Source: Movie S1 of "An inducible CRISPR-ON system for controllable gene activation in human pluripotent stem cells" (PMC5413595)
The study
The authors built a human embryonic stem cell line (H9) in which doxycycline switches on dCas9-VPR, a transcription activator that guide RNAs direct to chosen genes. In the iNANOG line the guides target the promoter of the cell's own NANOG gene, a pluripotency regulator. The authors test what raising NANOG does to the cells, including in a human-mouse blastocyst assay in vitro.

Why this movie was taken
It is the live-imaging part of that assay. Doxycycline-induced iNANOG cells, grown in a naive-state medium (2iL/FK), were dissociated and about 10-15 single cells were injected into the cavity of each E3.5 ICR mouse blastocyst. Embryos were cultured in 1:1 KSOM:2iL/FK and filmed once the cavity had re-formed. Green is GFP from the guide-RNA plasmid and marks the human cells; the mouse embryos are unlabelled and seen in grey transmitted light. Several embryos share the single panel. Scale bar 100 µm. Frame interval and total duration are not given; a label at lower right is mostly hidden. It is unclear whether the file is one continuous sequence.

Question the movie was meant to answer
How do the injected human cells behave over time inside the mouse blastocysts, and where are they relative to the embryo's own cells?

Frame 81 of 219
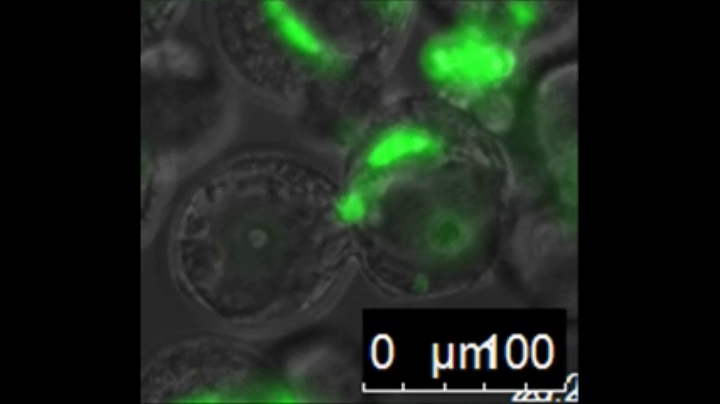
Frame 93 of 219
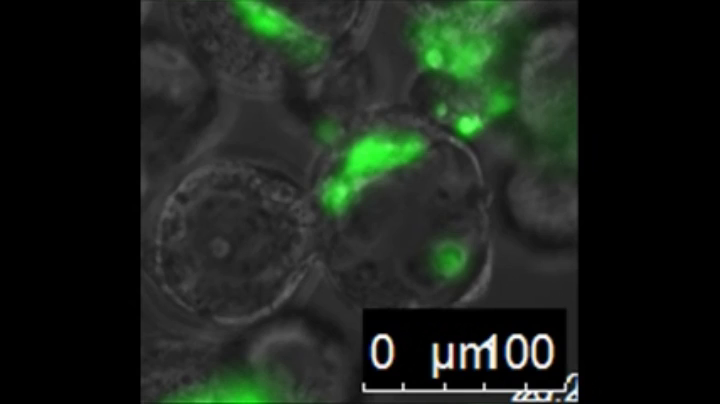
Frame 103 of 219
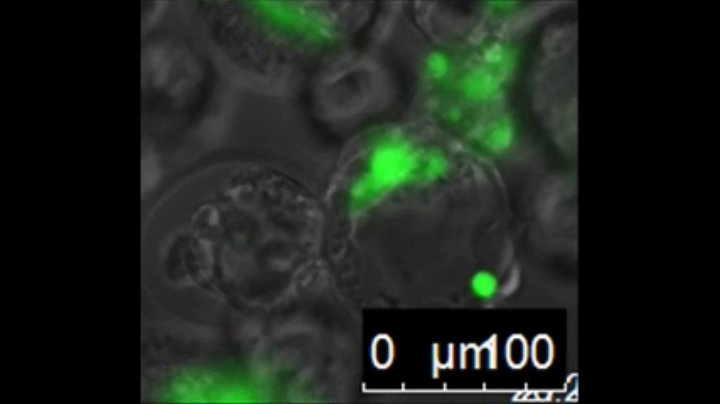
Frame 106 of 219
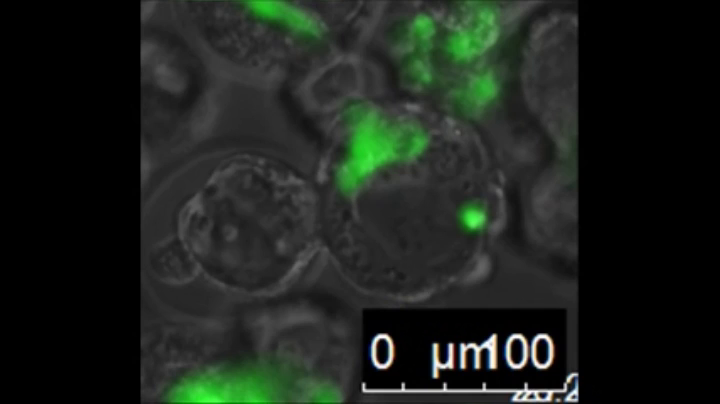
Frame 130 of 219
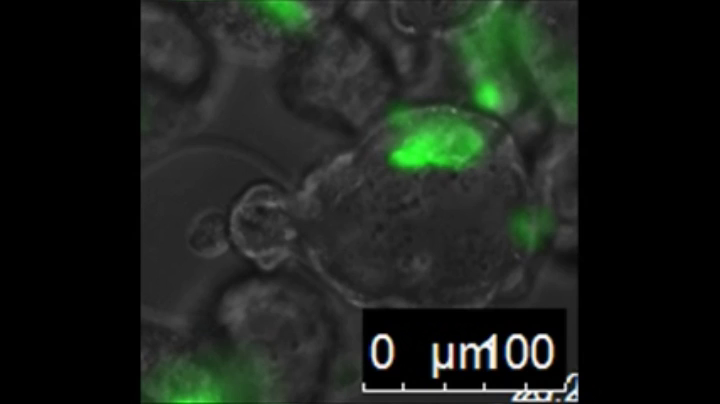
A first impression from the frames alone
The retained half drains only after the vesicle overtakes it in size, like two connected balloons. Seen: until about frame 81 the vesicle grows while the retained body stays near full size. By the notes' measurements, vesicle and body are about 80 and 87 µm across at frame 81, and the vesicle is the larger, at about 88 µm, by frame 93. The retained part then falls to about 65 µm (frame 103), pauses near 68 µm (106), reaches 37 µm (130) and is out by frame 133. Established physics: in two fluid-filled chambers under tension joined by a neck, pressure scales with tension divided by radius, so the smaller can empty into the larger. Inference: the first phase is pump-driven inflation, and once the sizes cross, hatching becomes a self-accelerating tension instability. The zona, contraction and focus complicate this. The background does not explain why the body stayed full for so long and then emptied.

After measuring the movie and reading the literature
Hatching mouse embryo empties steadily, without a snap
In one mouse embryo squeezing out of its shell, the part still inside kept its size until the outside part was as large, and then shrank at a roughly steady pace, with no sign of the runaway emptying expected of two equal connected balloons.

What cannot be tested comes first. This is 1 emptying event in 1 embryo, in one focal plane, with no measure of pressure, tension or neck flow. Any cause is inference.

The biology is a mouse blastocyst hatching as a figure of eight: one lobe inside its shell (the zona), one outside, joined through a hole. The first reader saw the inner lobe stay full until the outer overtook it, then drain, and proposed a two-balloon instability.

The shrinkage is real. Emptying rests on 18 distinct images, because most frames are copies, about 3 h by Fig 6E's clock. The inner lobe stays near 77-80 µm while the outer grows from 51 to 85 µm, then falls to 62 µm at frame 106 and about 38 µm at 130 by hand outline (automatic tracing gave 29). It is out at 133. The dates change: sizes cross between frames 62 and 71, not 81-93. Volume begins to fall near 79 (73-83), before a visible gap from the shell. The order fits the idea, but one event cannot show that equality is the trigger.

Transfer is favoured over a leak: after frame 78 the inner lobe loses about 15 thousand µm3 per image and the outer gains about 15. Single totals scatter widely, so a leak offset by pumping remains possible.

Self-accelerating emptying is not seen. A straight line fits (rms 8-11) better than two balloons of equal tension (16-25) in all five versions of the data, and curvature is within the null range each time. Against my reading, the version limited to frames 81-121 without 103 comes close to the null edge (-0.30 against -0.35), and a model in which the inner lobe is twice as tense, with a floor for cells, fits nearly as well as the line (11.7 against 10.4). Tension may therefore still drive the flow, but then equal size is not the trigger. The sharp step at 100-103 coincides with crumpling of both lobes, like a contraction. A thick cell layer near the neck suggests cells pass too, untracked.

The source paper shows this embryo in Fig 6E but discusses only the human cells. Fig S4 and the supplements add nothing, and two other movies are fixed reconstructions. The nearest paper, PMC5383253, already describes two-lobed hatching and collapse of either lobe; what is left is a size record of one embryo.

Verdict: an ordinary hatching sequence, usefully measured; the proposed trigger and acceleration are unsupported.

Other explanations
1a) Two balloons of equal tension, triggered at equal size (the reader's idea; about 7% as main driver). For: 1 of 1 event has the right order, crossing at 62-71 and decline from about 79, and the lost volume reappears on average. Against: best-fit rms is 16-25 versus 8-11 for a line in all 5 variants. Made to empty in the observed time, the model needs curvature of -0.6 to -1.0; observed -0.02. The rate is unrelated to 1/radius (r = -0.06), and falls from 18 to 12 thousand µm3 per image between halves. While the zona supports the body, size alone does not set its pressure (established physics).
1b) Tension-driven flow with the retained part about twice as tense (about 13%). For: with a floor for cell volume it fits almost as well as a line (rms 11.7 versus 10.4; 8.6 versus 8.8 without 103). Against: 14.4 versus 10.5 on the hand-traced tail, and it uses more free parameters. In this version equal size is no longer the trigger. Rising neck resistance could also hide acceleration; not tested.
2) Contraction-driven expulsion (about 10%). For: largest single loss, 45 thousand µm3, at 100 to 103 with both lobes crumpled. Against: decline precedes and outlasts it.
3) Leak and collapse (about 3%). For: total dips around 103-115. Against: no net loss over 78-130.
4) Focus or drift (about 2%). It affects single images by several µm but not a fall from 79 to about 38 µm and an empty shell.

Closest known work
Nearest: PMC5383253 (opened in passages), mouse figure-of-eight hatching by time-lapse, 74 of 95 hatching or hatched embryos, defining inside and outside blastocyst and collapse of either lobe. Same: two cavities joined through a small opening in the zona. Left as new: only the two-lobe size record of one embryo, its crossing and near-linear emptying, not stated in the passages read.
PMC5911372 (opened in passages): fertilised embryos emerge gradually over about 42 h, parthenogenetic ones break out within about 6 h. Same: hatching dynamics; differs: no two-lobe volumes in those passages.
PMC8445475 (opened in passages): theory of embryo lumens with Laplace-driven flow from small to large. Same physics; differs: cavity formation, no zona.
PMC7015891 (opened in passages): hatching site in mice; no emptying dynamics there.

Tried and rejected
- Frame-by-frame timing: most frames are held copies.
- First rim tracing gave no numbers; replaced.
- Fits at 66 and 68 (84-86 µm) caught the zona.
- Automatic values at 124 and 130 were too small; hand outlines checked, curvature then +0.09, still within null.
- First crossing script failed, rerun. First Laplace grid used a poor misfit measure, redone.
- My earlier wording that the instability was ruled against by curvature alone: narrowed to equal tension and fixed neck, since a twofold tension ratio fits.
- Neck width: zoomed views did not show both lips clearly; not measured.
- Post-hatch volumes inconsistent (720-1201 thousand µm3); not used.
- Other embryos as replicates: clipped or out of focus.

